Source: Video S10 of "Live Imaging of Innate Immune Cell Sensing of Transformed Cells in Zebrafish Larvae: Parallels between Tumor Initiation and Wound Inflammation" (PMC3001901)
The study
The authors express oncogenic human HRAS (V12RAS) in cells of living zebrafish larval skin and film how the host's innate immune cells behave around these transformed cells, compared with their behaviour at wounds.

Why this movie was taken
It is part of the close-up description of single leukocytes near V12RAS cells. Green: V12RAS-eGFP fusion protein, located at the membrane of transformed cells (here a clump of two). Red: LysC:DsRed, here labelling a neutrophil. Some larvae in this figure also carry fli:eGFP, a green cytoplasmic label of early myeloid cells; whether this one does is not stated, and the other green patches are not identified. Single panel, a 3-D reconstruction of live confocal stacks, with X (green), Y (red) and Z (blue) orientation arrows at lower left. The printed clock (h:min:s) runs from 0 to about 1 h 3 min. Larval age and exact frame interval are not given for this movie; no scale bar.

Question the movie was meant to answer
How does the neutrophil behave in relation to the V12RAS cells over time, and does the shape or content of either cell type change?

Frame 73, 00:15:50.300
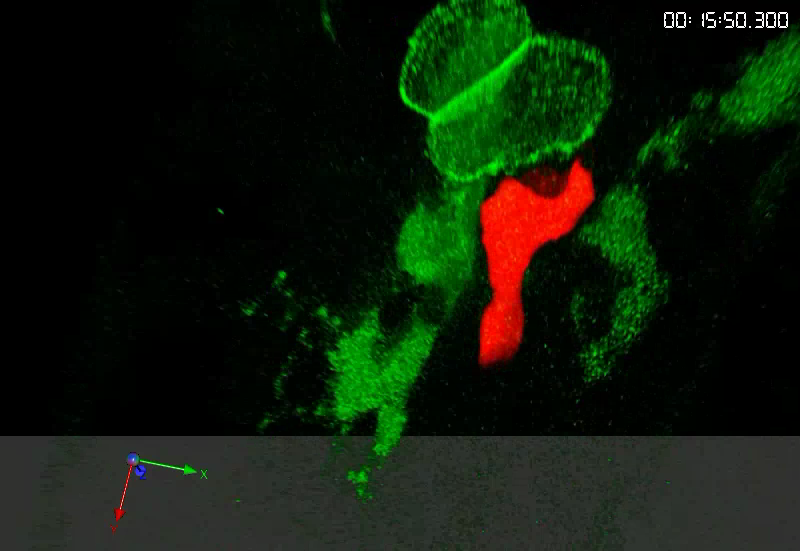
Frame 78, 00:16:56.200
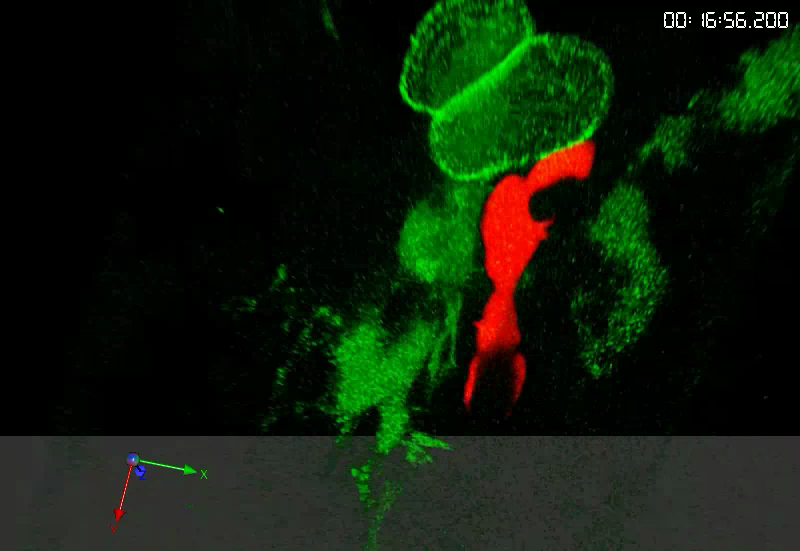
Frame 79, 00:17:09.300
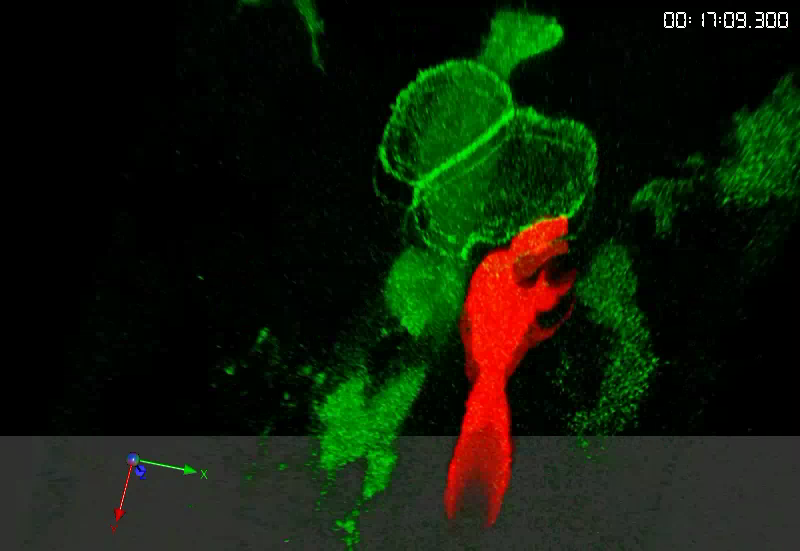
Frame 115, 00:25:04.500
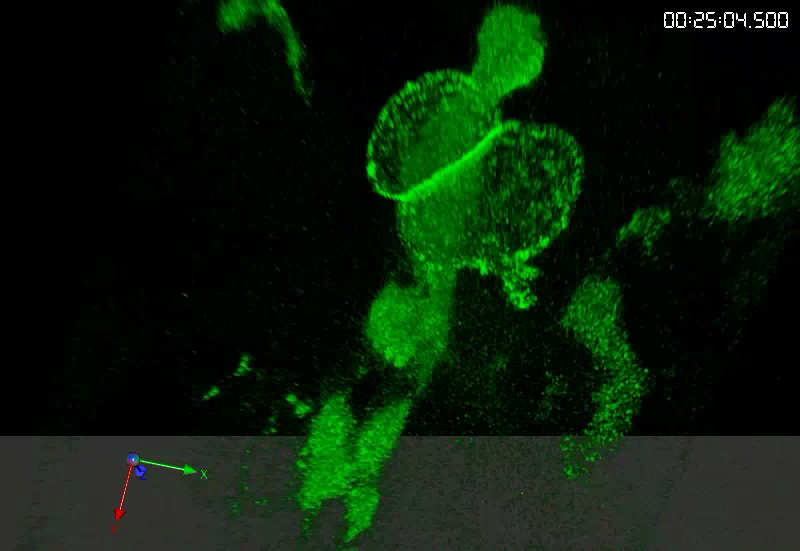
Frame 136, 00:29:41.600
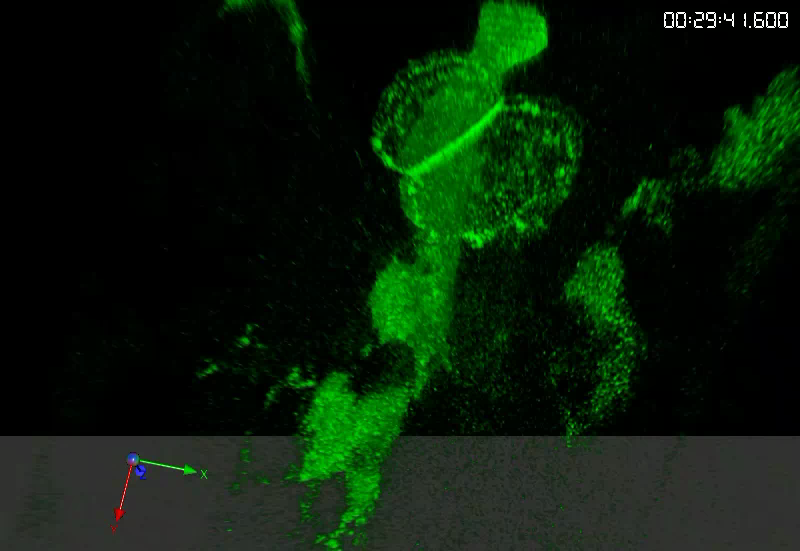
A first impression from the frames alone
Neutrophil repeatedly forks or dims at about one tissue spot, suggesting a hidden obstacle. By eye, the neutrophil's end away from the V12RAS pair thins, hollows or forks in nearly the same place relative to neighbouring eGFP landmarks at about 10:46, 16:03 to 17:49 and 21:33. On the return at 51:01 two arms converge beyond a gap in this region, and the final process forks there at 1:02:53. The notes treat these as separate actin-front events. An unlabelled body, such as a cell, fibre or nerve, could split each process, so some apparent competition between fronts would be steering around tissue geometry. Leukocytes are known to send arms around obstacles before committing to one. A local dip out of the imaged volume would also recur at one place.

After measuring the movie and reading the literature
Neutrophil gaps recur near one tissue spot
In one neutrophil leaving two cancer-gene-expressing skin cells, dim or forked gaps recurred near one patch of tissue, but the movie cannot show whether a hidden body split it, part of it sloped out of view, or it branched there by chance.

What cannot be tested comes first: without raw z-stacks or a membrane or matrix label, this movie cannot tell a hidden body from a cell sloping out of the imaged depth. Everything below concerns one neutrophil in one movie.

A neutrophil leaves a pair of V12RAS cells, disappears, and returns. The first reader saw its far end fork, hollow or fade at one place and suspected an obstacle. The specimen drifts and is re-centred, so I registered frames to green landmarks. On the way out, gap positions in 4 of 5 epochs then agree within 16 px in x and 5 px in y. They are tighter in tissue coordinates than in display coordinates or measured from the cell's far end. Random placement along the far half of the cell rarely gives this (p=0.002), but a stricter test that keeps the cell's own shape does not reach 5% (p=0.058-0.075), and I chose the epochs after seeing the movie.

The rest of the claim is weaker. The fork at 16:03 lies about 34 px short, where solid cell is seen soon after. On return, two arms flank the spot in only 2-3 of 9 frames, just before the 51:01 event that the reader cited. The final fork is about 150 px away. No single point is an empty flanked gap in more than 12 of 40 outbound frames.

The outbound gaps fade inwards over 17-32 px while the cell's sides are crisp, and many keep some red. This suggests thinning or a slope in depth, which I favour at 45%. Yet visible red did not rise with drift as simple clipping might predict, and some gaps fall nearly to background. Draping over a body would look similar; the cell closes round the spot and passes to its right. A very faint green patch lies about 20 px away, but it depends on drift and is near-absent in some frames. I give a real body 30%, and branching or thinning that coincides by chance 25%.

Figure 5D, the source paper's only panel from this movie, precedes these gaps and marks a hole at the contact edge. The passages read describe nibbling, not an obstacle. Neutrophil fronts splitting round obstacles are already described (PMC10150694). At most, the setting is new. The useful caution is that forks near this spot should not be counted as independent evidence of competing fronts.

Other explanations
1) A real body splits or indents the process, about 30%. FOR: 4 of 5 outbound epochs coincide; in frames 91-104 the cell closes round the spot and passes to its right; arms flank it briefly on return. A very faint green patch at registered (470-495, 420-450) has contrast up to 14.3 grey levels and is positive in 95% of frames while the neutrophil is away; it is also seen in frames 1-15. AGAINST: return flanking in only 2-3 of 9 frames; the patch is about 20 px from the gap centre, near-absent in frames 16-43, and its contrast is nearly as high unregistered (7.7 against 9.4), so drift and the rendered grey floor may shape it; bright cell covers that position at times. A soft edge also fits draping over a body, so this is not excluded.
2) Ordinary branching or thinning that coincides along a narrow route, about 25%. FOR: the shape-preserving test misses 5% (p=0.058-0.075); neutrophils fork elsewhere; the final fork is about 150 px off; Figure 5D shows a soft-edged dark cup in the side of the process as well. AGAINST: p=0.002 for random placement.
3) Nuclear exclusion or phagosomes: unlikely as main cause. Holes near the pair are sharp-edged; far-end gaps are open and soft. No nuclear label.

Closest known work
Nearest: PMC10150694 (opened, passages). HL60 neutrophil-like cells split their front round an oval obstacle and one front retracts; its introduction says imaging in zebrafish and mice shows neutrophils often splitting fronts at physical barriers. Same: split and commit. Differs: known obstacle and clear cell edges; here no obstacle is seen. Left as new: at most the setting beside V12RAS cells, and that is unproven.
PMC8167051 (opened, passages): neutrophils deform round endothelial focal adhesions. Differs: labelled obstacle, culture.
PMC12307229 (opened, passages): pillars split the lamellipodium of dendritic cells. Differs: cell type, device.
PMC9225946 (opened, keyword search only, no match): cited by PMC10150694; its zebrafish content was not verified.
PMC7265309 (not opened, abstract): dendritic cells retract competing protrusions.

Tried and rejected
First registration hit its 45 px search limit; redone with 110 px. 'Bottom of red' in a check was contaminated by the axis arrow and is not used. Green area against drift was weak (r=0.26) and red area against drift ran opposite to a simple clipping prediction (r=-0.36). Frames 79 and 89 are smeared and were excluded from the chance test. The faint green patch was followed but not accepted as an obstacle. The claim that the spot is consistently flanked on return was dropped after the count of 2-3 of 9 frames.

